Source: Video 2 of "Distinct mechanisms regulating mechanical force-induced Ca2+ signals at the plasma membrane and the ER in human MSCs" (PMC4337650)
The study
The authors use optical laser tweezers to pull on a 10 µm bead stuck to the surface of cultured human mesenchymal stem cells (force 300 pN), and use FRET biosensors to follow calcium in different parts of the cell.

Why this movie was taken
It looks directly at calcium inside the endoplasmic reticulum (ER). The cell expresses an ER-targeted FRET calcium biosensor (D3ER); the bead is coated with fibronectin. According to the text, there is no calcium in the medium; no inhibitor is mentioned. Colours show the YPet/ECFP emission ratio: hot colours mean a high ratio (more ER calcium), cold colours a low ratio (less). Single panel, covering times before and after force is applied; the moment of force onset and the bead position are not marked. Stated duration 450 s over 41 frames, about 11 s apart (the methods give 10 s intervals). No clock or scale bar is visible.

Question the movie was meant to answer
Does the calcium level in the ER change when the bead is pulled, and if so, when, where and in which direction?

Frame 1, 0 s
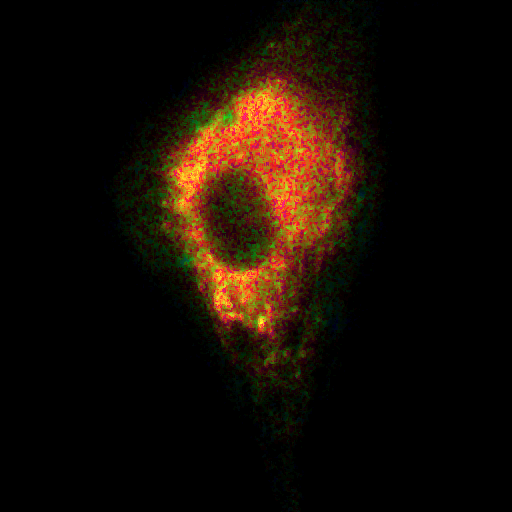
This human mesenchymal stem cell stores calcium in its ER, a continuous membrane network that wraps the nucleus and thins toward the cell edges. SERCA pumps load the lumen to hundreds of micromolar, far above the cytosol, while leak and release channels such as IP3 receptors let calcium out. D3ER sits inside that lumen, and its YPet/ECFP ratio rises as it binds calcium. The sensor marks a dense perinuclear ER, thickest to one side of the nucleus and extending below it toward a tapering process. The nucleus itself excludes it, and the faint signal there is probably out-of-focus ER above or below.

The fibronectin bead should grip integrins linked to the actin cytoskeleton, so pulling it tests whether surface force can reach this deep store. With no calcium outside, a release could not be readily refilled by entry, so a net loss should show as a falling ratio.

The store now looks well filled: the ratio is high through most of the perinuclear ER. It reads lower in the sparse periphery, where weak signal makes the ratio unreliable, and the pixel-scale mottling is probably noise rather than calcium microdomains. This presumably is the resting state before force, though onset is unmarked.

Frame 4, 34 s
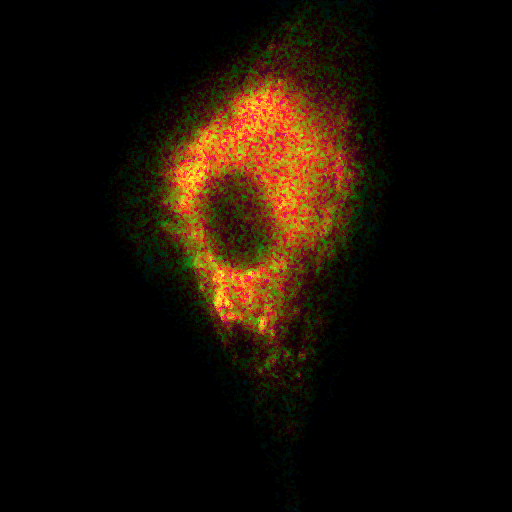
The ER largely holds its calcium over this half minute. D3ER still reports a high ratio through the thick perinuclear ER and in the ER below the nucleus, with no front or spreading region of loss. The thin ER along the lower flank of the nucleus and the outer margin of the thick side show slightly more intermediate and low readings by 22 to 34 s. That shift is close to the frame-to-frame flicker, so it is at most a hint of early decline; a small low-ratio patch at the ER's outer edge at 0 s was gone by 11 s.

A steady ratio means SERCA uptake is roughly matching leak, probably by recapturing calcium that escapes into the cytosol. Calcium-free medium alone therefore does not empty this store quickly, although a slow loss could still show later. The ER's shape and the nucleus also stay put, so no pull on them is evident. This stretch serves as a working baseline, whether or not force has begun.

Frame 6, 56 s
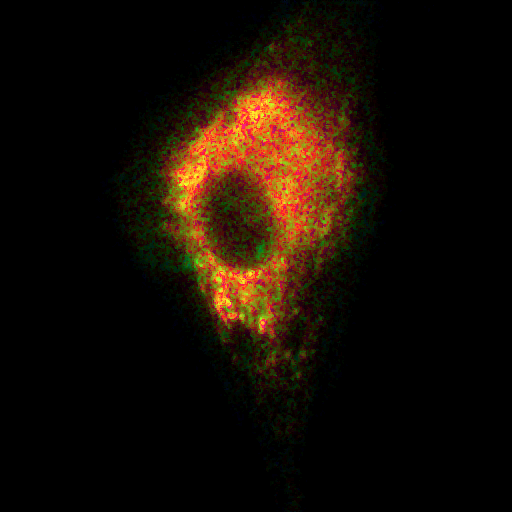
The ER still holds most of its calcium: D3ER keeps a high ratio through the thick perinuclear network at 45 and 56 s, with no wave or store-wide drop. Uptake by SERCA therefore still appears to keep pace with leak, and any release through IP3 receptors is too small or too well recaptured to show here.

Two small spots read low: one on the outer flank of the ER beside the lower nucleus, and one at the nucleus's lower edge. Both have been there since 0 s; the second was faint at 34 s and is clear again by 56 s. Their persistence argues against pure pixel noise, but neither spreads into the connected lumen, as a growing release might. They could be local depletion, or an autofluorescent granule or weak sensor signal distorting the ratio. The ER below the nucleus also shows more intermediate readings at 56 s, but its texture looks sharper there, so a slight focus shift could contribute. Decline remains only a possibility.

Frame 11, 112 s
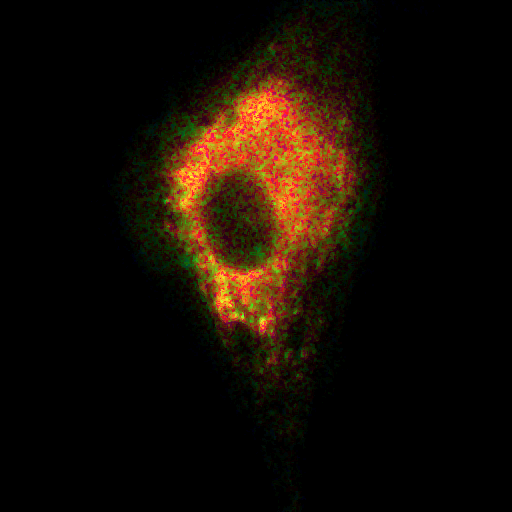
The ER store still holds its calcium at nearly two minutes. D3ER keeps a high ratio through the thick perinuclear network, and no loss front crosses the lumen. The ER below the nucleus, which gave more intermediate readings at 56 s, is back to mostly high ones, so that dip was probably flicker or focus rather than the start of emptying. With no calcium outside to replace losses, this steadiness suggests that SERCA is still recapturing most of what leaks out.

The low spot on the outer flank persists, and the one at the nucleus's lower edge fluctuates; neither spreads, which fits a fixed local source better than a growing release.

One new feature is a faint low-ratio patch just outside the dense ER along its upper flank, first visible at 90 s and still there at 112 s. It could be local depletion in thin peripheral ER, but sensor signal there is weak, and material shifting into focus could do the same. The adjoining thick ER does not follow it down.

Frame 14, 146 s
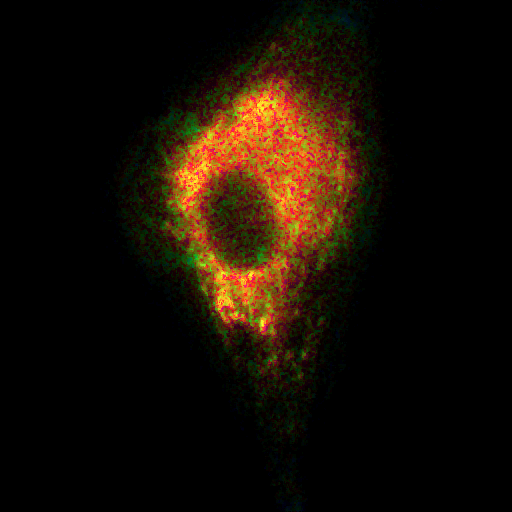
The ER may be starting to lose a little calcium, but the store is still well filled. D3ER shows slightly more intermediate readings at 135 and 146 s in the ER below the nucleus, along its lower flank and in the outer, lower part of the thick side, while the core of the thick ER stays mostly high. A small excess of leak or release over SERCA uptake could lower thin ER this way. However, the similar dip at 56 s reversed, so this one needs to persist before it counts as depletion.

No front moves through the lumen, which argues against a large, abrupt opening of release channels. The low patch outside the upper flank is still there and somewhat clearer, while the two older low spots stay in place without spreading. New very low readings at the far upper edge and in the tip of the lower process at 146 s fall where sensor is scarcest, so they are weak evidence for calcium loss.

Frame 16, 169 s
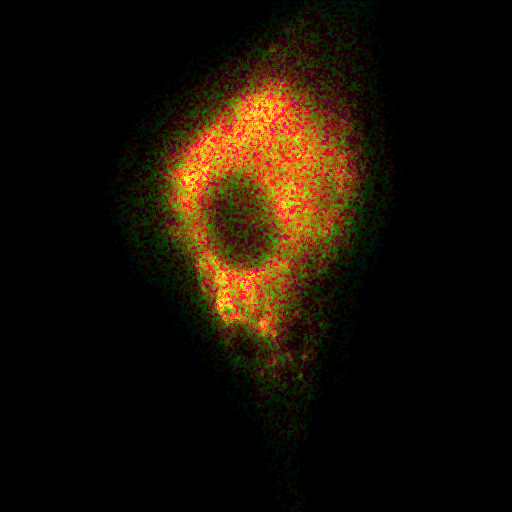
The ER's calcium reading dips a little further at 169 s while the plane of the cell being imaged probably changes, so the dip is poor evidence for release. D3ER shows more intermediate readings through the thick side, including its core, and below the nucleus. This is the lowest reading so far, yet it is only slightly below the 135 s dip and most of the network still reads high. The dim nuclear area also shifts toward lower ratio, as light from the same lumen would if calcium fell, but dimmer, blurred signal could do the same.

Between 158 and 169 s all three low-ratio spots (upper flank, outer flank and the nucleus's lower edge) fade together, while the ER's fine texture softens, its margin broadens and the nucleus shifts slightly. Separate depleted pockets would be unlikely to refill in the same 11 s, so a focus shift that moved small objects out of view is likelier. This weakens the earlier suggestion of local depletion and favours granules or another non-calcium signal. No release front appears. Bead pulling could have shifted the cell in depth, but focus drift would look the same, so this does not establish force onset.

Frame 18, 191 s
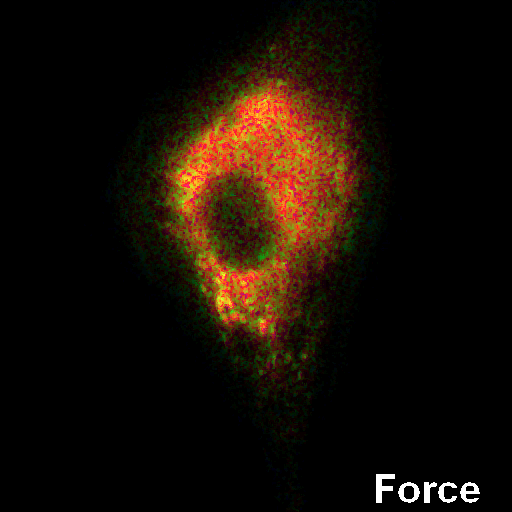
The cell is now under force: a "Force" label appears at 191 s and is absent at 180 s, so pulling on the fibronectin-bound bead probably began between those frames. Everything earlier becomes the resting baseline, and the depth shift seen by 169 s was probably focus drift rather than a response to pulling.

The ER shows no clear calcium release in this first loaded frame. D3ER still reports a mostly high ratio through the thick perinuclear network and the ER below the nucleus, with no front of loss. The signal is dimmer overall, but the hue carries the ratio, so dimming alone is not depletion. Integrin-borne tension could reach the ER within seconds, but a small efflux would take longer to lower so large a store.

The low spot at the nucleus's lower edge returned by 180 s, before the label, so force did not cause it. ER texture sharpens at 191 s, from refocusing or slight displacement by the pull.

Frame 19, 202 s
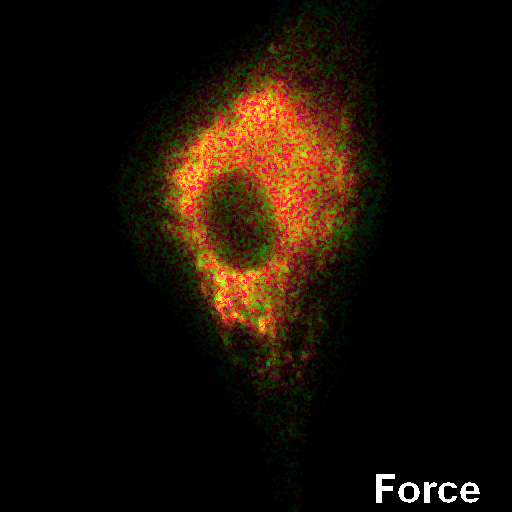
The ER still holds its calcium about 11 s into the labelled force period. D3ER reads high through the thick perinuclear network, at least as high as at 191 s and within the range seen at rest, and no front of loss spreads from any side. The ER below the nucleus and along its lower flank does not fall either. If the pull has opened release channels, the efflux is still too small, or too well recaptured by SERCA, to lower the store.

The network is somewhat brighter than in the previous frame, but its texture and position barely change, so the cell sits in nearly the same plane as at 191 s. No further displacement is passed on visibly to the ER or nucleus at this moment. The low spot at the nucleus's lower edge persists without spreading, as it did before force.

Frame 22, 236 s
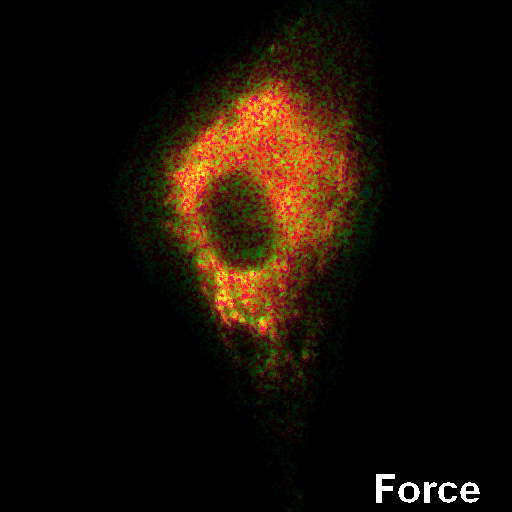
The ER keeps its calcium 25 to 45 s after labelled force onset. D3ER gives slightly more intermediate readings at 214 s, in the thick side next to the nucleus, along the opposite outer ER and below the nucleus. This dip eases by 225 s and does not deepen by 236 s. It is no larger than the dips seen before force: about a fifth of the ER reads low throughout, as at rest, so it is not evidence of a progressive loss.

Uptake by SERCA therefore still appears to balance leak and any force-triggered efflux through channels such as IP3 receptors. A connected lumen would share a small local release widely and could hide it, so a steady reading does not rule one out.

The low spot at the nucleus's lower edge looks larger at 214 to 225 s and more diffuse at 236 s, but it was present before force and does not extend into the network, so it does not mark a release site.

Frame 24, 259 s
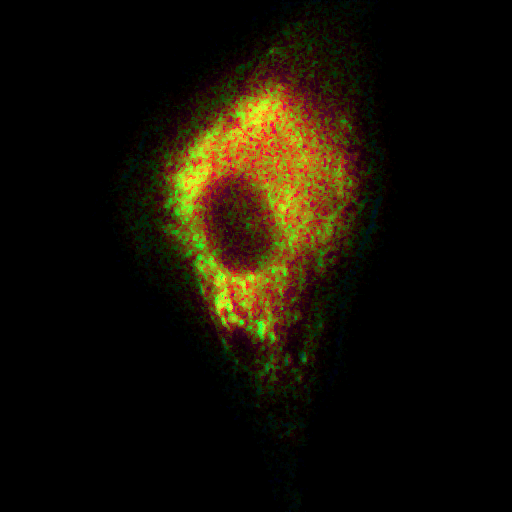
The ER's calcium reading falls abruptly between 248 and 259 s, by far the largest shift so far. At 248 s D3ER still reads mostly high, within the resting range. One frame later the share of the ER giving low readings roughly doubles, from 22 to 43%. The fall is strongest along the outer ER opposite the thick side and in clumps below the nucleus, smaller in the thick side and the band above the nucleus, and absent from its outer, lower part. A force-triggered opening of IP3 receptors could drain a connected lumen this widely, about 70 s after labelled onset.

Part of the drop is probably optical. Light over the nucleus comes from ER above and below it and should fall too, but that area and the sparse margins shift toward higher ratio while ER texture softens slightly, which suggests a focus or alignment mismatch between the ECFP and YPet images. A mismatch mainly redistributes ratio, however, and the average over the whole cell also falls, so some real loss remains possible.

The whole visible cell also shifts toward its lower process by about 3% of the nucleus's length. That could be contraction driven by released calcium, or movement of the sample that caused the mismatch. The "Force" label is gone from 248 s; it may mark only onset.

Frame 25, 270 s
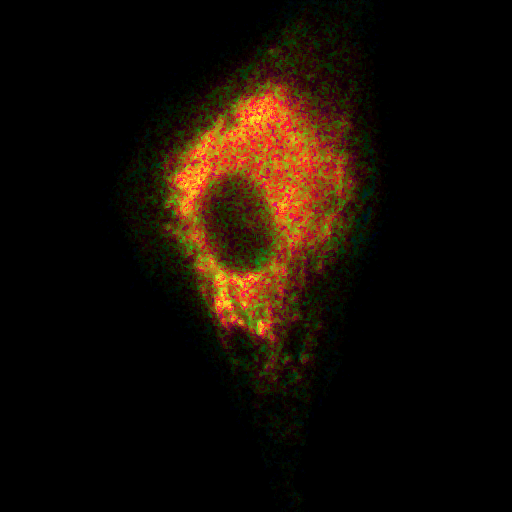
The ER returns to a mostly high calcium reading within one frame, so the sharp drop at 259 s did not persist. By 270 s D3ER reads as it did at rest through the thick perinuclear network, along the opposite outer ER and in the clumps below the nucleus.

The dim nuclear area and sparse outer margins change the other way, back toward lower ratios, the low spot at the nucleus's lower edge reappears, and ER texture sharpens again. A calcium change in the lumen should not produce this paired reversal, so a brief focus or channel mismatch contributed. The cell itself has moved only slightly back from its new position, so the displacement outlasts the low reading.

A short release followed by SERCA recapture remains possible, since calcium still in the cytosol can be pumped back without outside supply, but refilling everywhere within about 11 s would be fast. For comparison, in another cell line driven to empty its ER with SERCA blocked, a related sensor took 60 to 120 s to reach its lowest reading (PMC5038697); a small, recaptured release could be quicker. Sustained depletion is not established.

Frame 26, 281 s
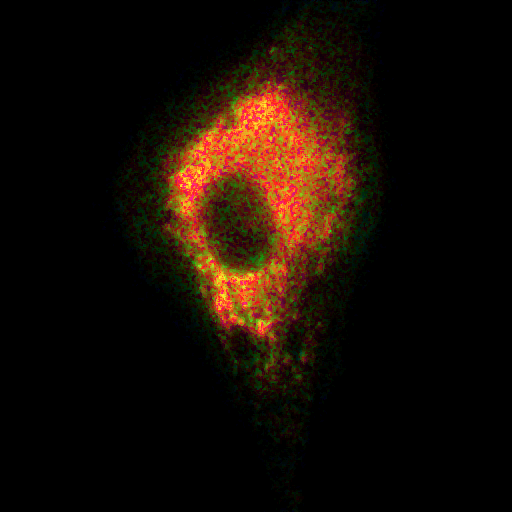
The ER is at its best-filled reading so far, about 90 s after labelled force onset. D3ER reads high through the thick perinuclear network, and readings rise further at the top of the dense ER, along the opposite outer ER and in the ER below the nucleus, to slightly above any resting frame. The 259 s drop therefore left no deficit behind.

A single-frame excursion with full recovery fits a brief optical mismatch, but it would also fit a short release that SERCA has fully recaptured; the small rise above rest is too close to frame-to-frame variation to count as overfilling. The outer, lower part of the thick side keeps a mix of intermediate readings, but it did so before force, and no front spreads from it. The low spot at the nucleus's lower edge also stays put without growing.

SERCA uptake again appears to balance leak and any force-triggered release. Small releases could be recaptured between frames, or be too small a fraction of this large store to move the ratio, so a steady reading does not rule them out.

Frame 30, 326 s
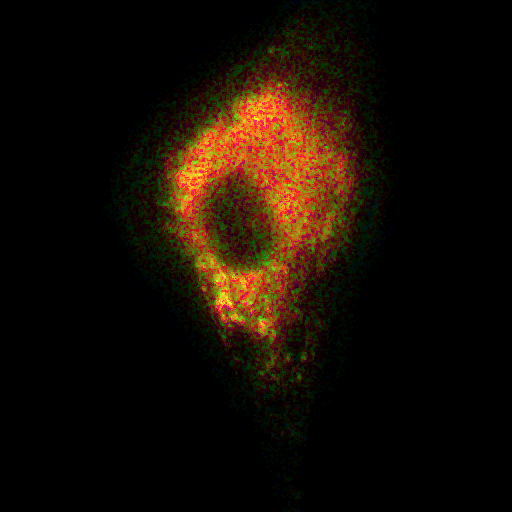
The ER drifts slightly down in calcium reading about 115 to 135 s after labelled force onset, from a well-filled level back into the resting range. D3ER reads mostly high at 292 and 304 s. Intermediate readings then become more common beside the nucleus in the thick side at 315 s, and by 326 s they are clearest in the ER below the nucleus. The outer part of the thick side does not follow, the band above the nucleus stays high, and no front spreads from a single site. A modest efflux, through IP3 receptors or leak, slightly outpacing SERCA in a connected lumen could look like this, but resting dips were as large.

The cell's depth or shape also appears to change at 326 s: the upper nuclear edge becomes more pointed and small loops show in the ER at its lower flank. Focus change or YPet bleaching could therefore explain part of the shift, as could slow loss into calcium-free medium without force. The low spot at the nucleus's lower edge, faint from 292 to 315 s, is partly back at 326 s, so it does not mark a growing release site.

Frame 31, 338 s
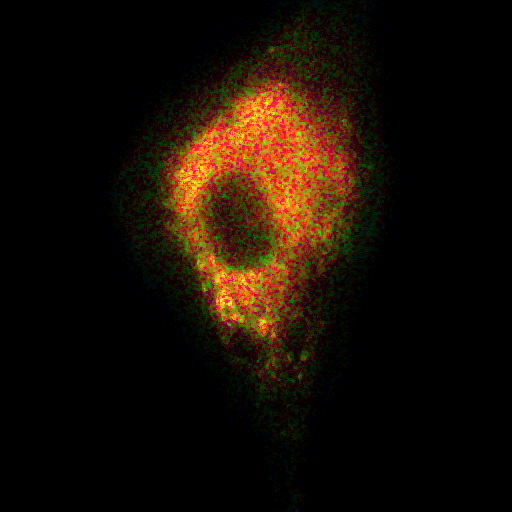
The ER does not go on losing calcium: about 145 s after labelled force onset, D3ER stays close to its 326 s level and within the resting range. High readings return to the ER below the nucleus, where the dip was clearest, while the thick side gives slightly more intermediate readings. The band above the nucleus stays high, and no front of loss appears.

Opposite small changes in neighbouring parts of one lumen fit frame-to-frame variation better than a store-wide loss. The pointed upper nuclear edge rounds off at the same time, so a brief change in depth or focus probably shaped part of the 326 s pattern. YPet bleaching alone should not reverse like this.

SERCA recapturing a small release from the cytosol could also restore the reading below the nucleus without outside calcium. The low spot at the nucleus's lower edge persists in place. Sustained, force-driven emptying is still not evident.

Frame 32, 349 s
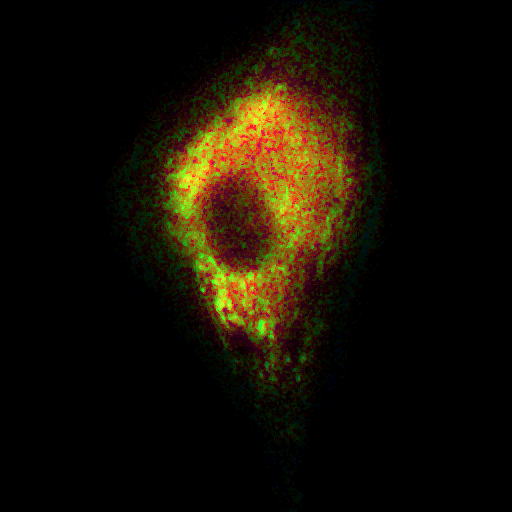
The ER's calcium reading falls again within one frame, about 160 s after labelled force onset, and this drop closely resembles the one at 259 s. D3ER shifts from mostly high to intermediate or low readings across most of the network; the share of the ER reading low rises from 21 to 41%. The fall is strongest along the outer ER opposite the thick side and in the clumps below the nucleus. The inner part of the band above the nucleus keeps more high readings.

IP3 receptors opening along a connected lumen could cause such a wide, frontless loss, and the average over the whole cell falls as well. The earlier optical signature also returns, however: the dim nuclear area moves toward higher ratio, ER texture softens slightly, and the low spot at the nucleus's lower edge disappears. A focus or channel mismatch therefore probably contributes.

The cell moves again too, by about 1% of the nucleus's length on average, toward the lower process, and more in the upper ER than in the thick side. Released calcium could drive such a contraction, or movement could create the mismatch. Drops this large have appeared only after labelled onset. Whether the low reading persists will help separate emptying from another brief excursion.

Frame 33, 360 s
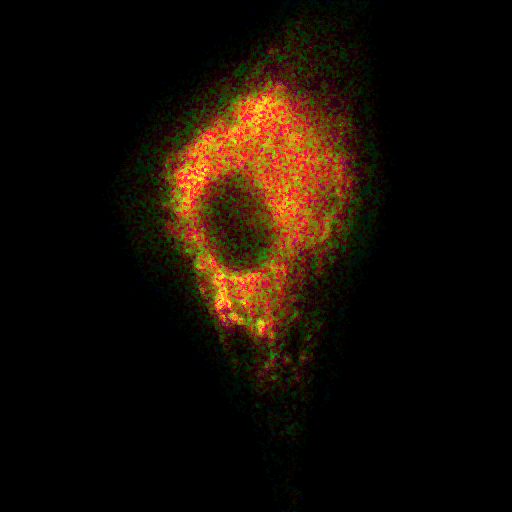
The ER's calcium reading rebounds within one frame, about 170 s after labelled force onset, so the 349 s drop did not persist. D3ER again reads mostly high in the band above the nucleus, along the opposite outer ER and in the clumps below the nucleus, although some intermediate readings remain mixed through the thick side.

The optical signature reverses with it, as it did after 259 s: the dim nuclear area shifts back toward lower ratio, ER texture sharpens, and the low spot at the nucleus's lower edge reappears. A brief focus or channel mismatch therefore contributed to this second drop too, though it need not account for all of it.

Two such excursions, about 90 s apart and both after onset, could instead reflect pulsed IP3-receptor release with SERCA recapture. Mesenchymal stem cells from fat show spontaneous cytosolic calcium oscillations at a mean interval of 82 s, with wide variation (PMC4999807), so the spacing is plausible. Two events cannot establish a rhythm, and the cell moved at both, so contraction under load or sample movement stays open. Sustained emptying of the store is still not evident.

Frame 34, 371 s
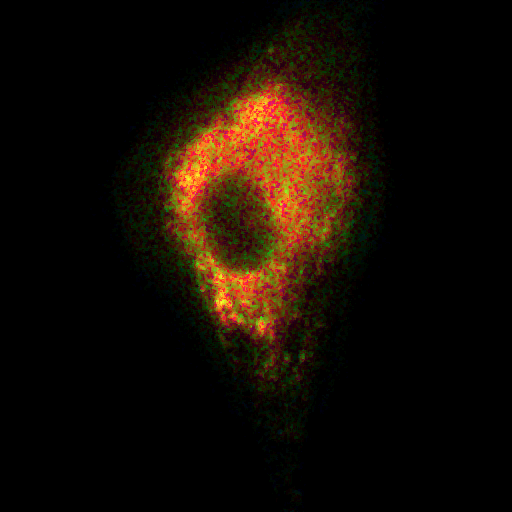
The ER stays well filled about 180 s after labelled force onset. D3ER reads slightly higher overall than at 360 s, with more high readings at the top of the dense ER, in the band above the nucleus and along the opposite outer ER. Only the thick side moves the other way, most clearly in its outer, lower part, which gives more intermediate readings.

A small efflux through IP3 receptors or leak could leave such a regional difference for a time, because calcium-binding proteins in the lumen slow calcium's spread. The change is no larger than earlier variation in the same region, however, and that part of the thick side gave similar readings before force. The low spot at the nucleus's lower edge thins and blurs.

The store therefore recovered from the 349 s drop without a visible deficit. SERCA recapture of a brief release would do this, and so would the end of an optical mismatch.

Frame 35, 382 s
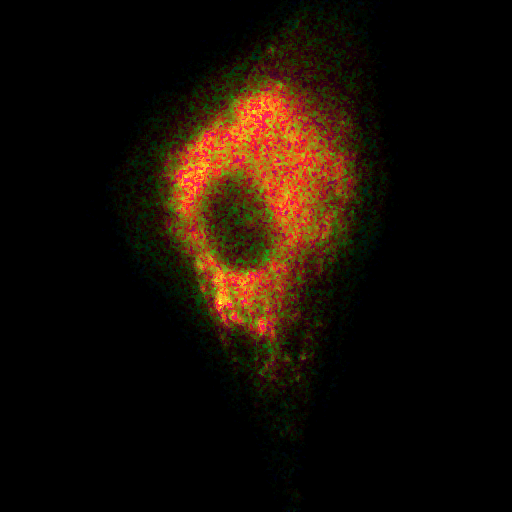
The ER's calcium reading rises a little more about 190 s after labelled force onset, to the upper end of what the movie shows. D3ER reports more high readings through the thick side next to the nucleus, along the opposite outer ER and in the clumps below the nucleus. The outer, lower part of the thick side stays mixed.

SERCA recapturing a small release from the cytosol could lift the store this way without outside calcium. However, the dim nuclear area shifts toward lower ratio and the low spot at the nucleus's lower edge becomes clearer again. This is a milder form of the paired reversal seen after 259 and 349 s, so focus or channel alignment probably contributes.

The high reading argues against a lasting net loss from the two drops. Bleaching or steady leak into calcium-free medium should not reverse, and the store still looks well filled.

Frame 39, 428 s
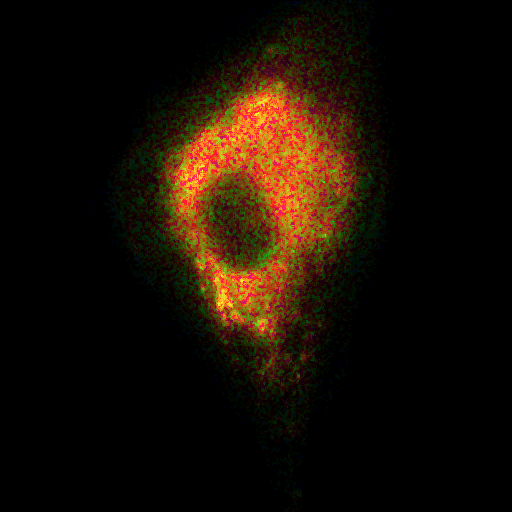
The ER gives a slightly lower calcium reading from 394 to 416 s, then recovers to its resting level by 428 s, about 240 s after labelled force onset. D3ER turns more intermediate at 394 s along the outer ER opposite the thick side, at the top of the dense ER and below the nucleus, and stays there for about 30 s. By 428 s high readings return along that outer ER and beside the nucleus, but the outer thick side stays mixed, as it often has.

The dip is far milder than those at 259 and 349 s and no deeper than the lowest resting frame, but it lasts three frames instead of one. A small efflux that SERCA then recaptures would suit that pace. The dim nuclear area shifts toward higher ratio at 394 s but returns by 405 to 416 s while the ER stays lower, so channel mismatch explains the start better than the whole dip. ER texture is also softer than at 382 s, so focus may contribute. No front appears, and the low spot at the nucleus's lower edge, which fades at 405 s and returns, does not spread into the network. Small, reversible releases remain possible; sustained emptying is still not evident.

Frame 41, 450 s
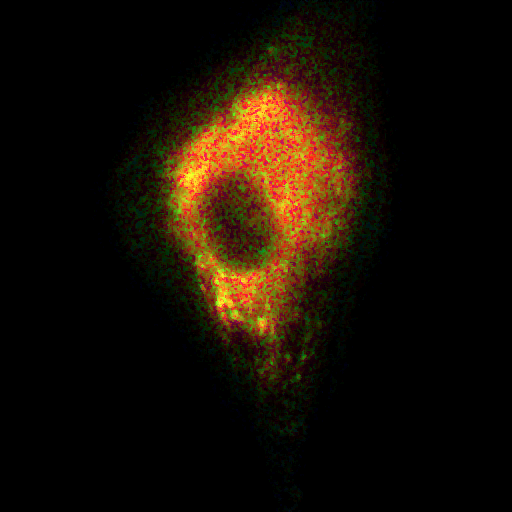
The ER's calcium reading slips again as the movie ends, about 250 to 260 s after labelled force onset, and this time the shift lasts two frames. At 439 s D3ER gives its lowest reading outside the two sharp drops, just below the lowest resting frame, with more intermediate readings along the outer ER opposite the thick side and beneath the nucleus. At 450 s most of these remain, while the inner thick side stays mixed with many high readings. Efflux through IP3 receptors slightly outpacing SERCA could do this, and its persistence fits a real loss better than the single-frame drops did.

However, the dim nuclear area again moves toward higher ratio, ER texture is soft, and the low spot at the nucleus's lower edge fades at 439 s before partly returning, so focus or channel mismatch probably contributes. From 394 s on, the ER averages slightly below rest, by about a tenth of the 259 s drop; slow leak into calcium-free medium or bleaching could explain that without force.

Across the movie, the broadest dips all follow onset, which leaves room for brief, reversible force-triggered releases. The store never visibly empties, no release front appears, and without an unpulled control, force cannot be shown as the cause.

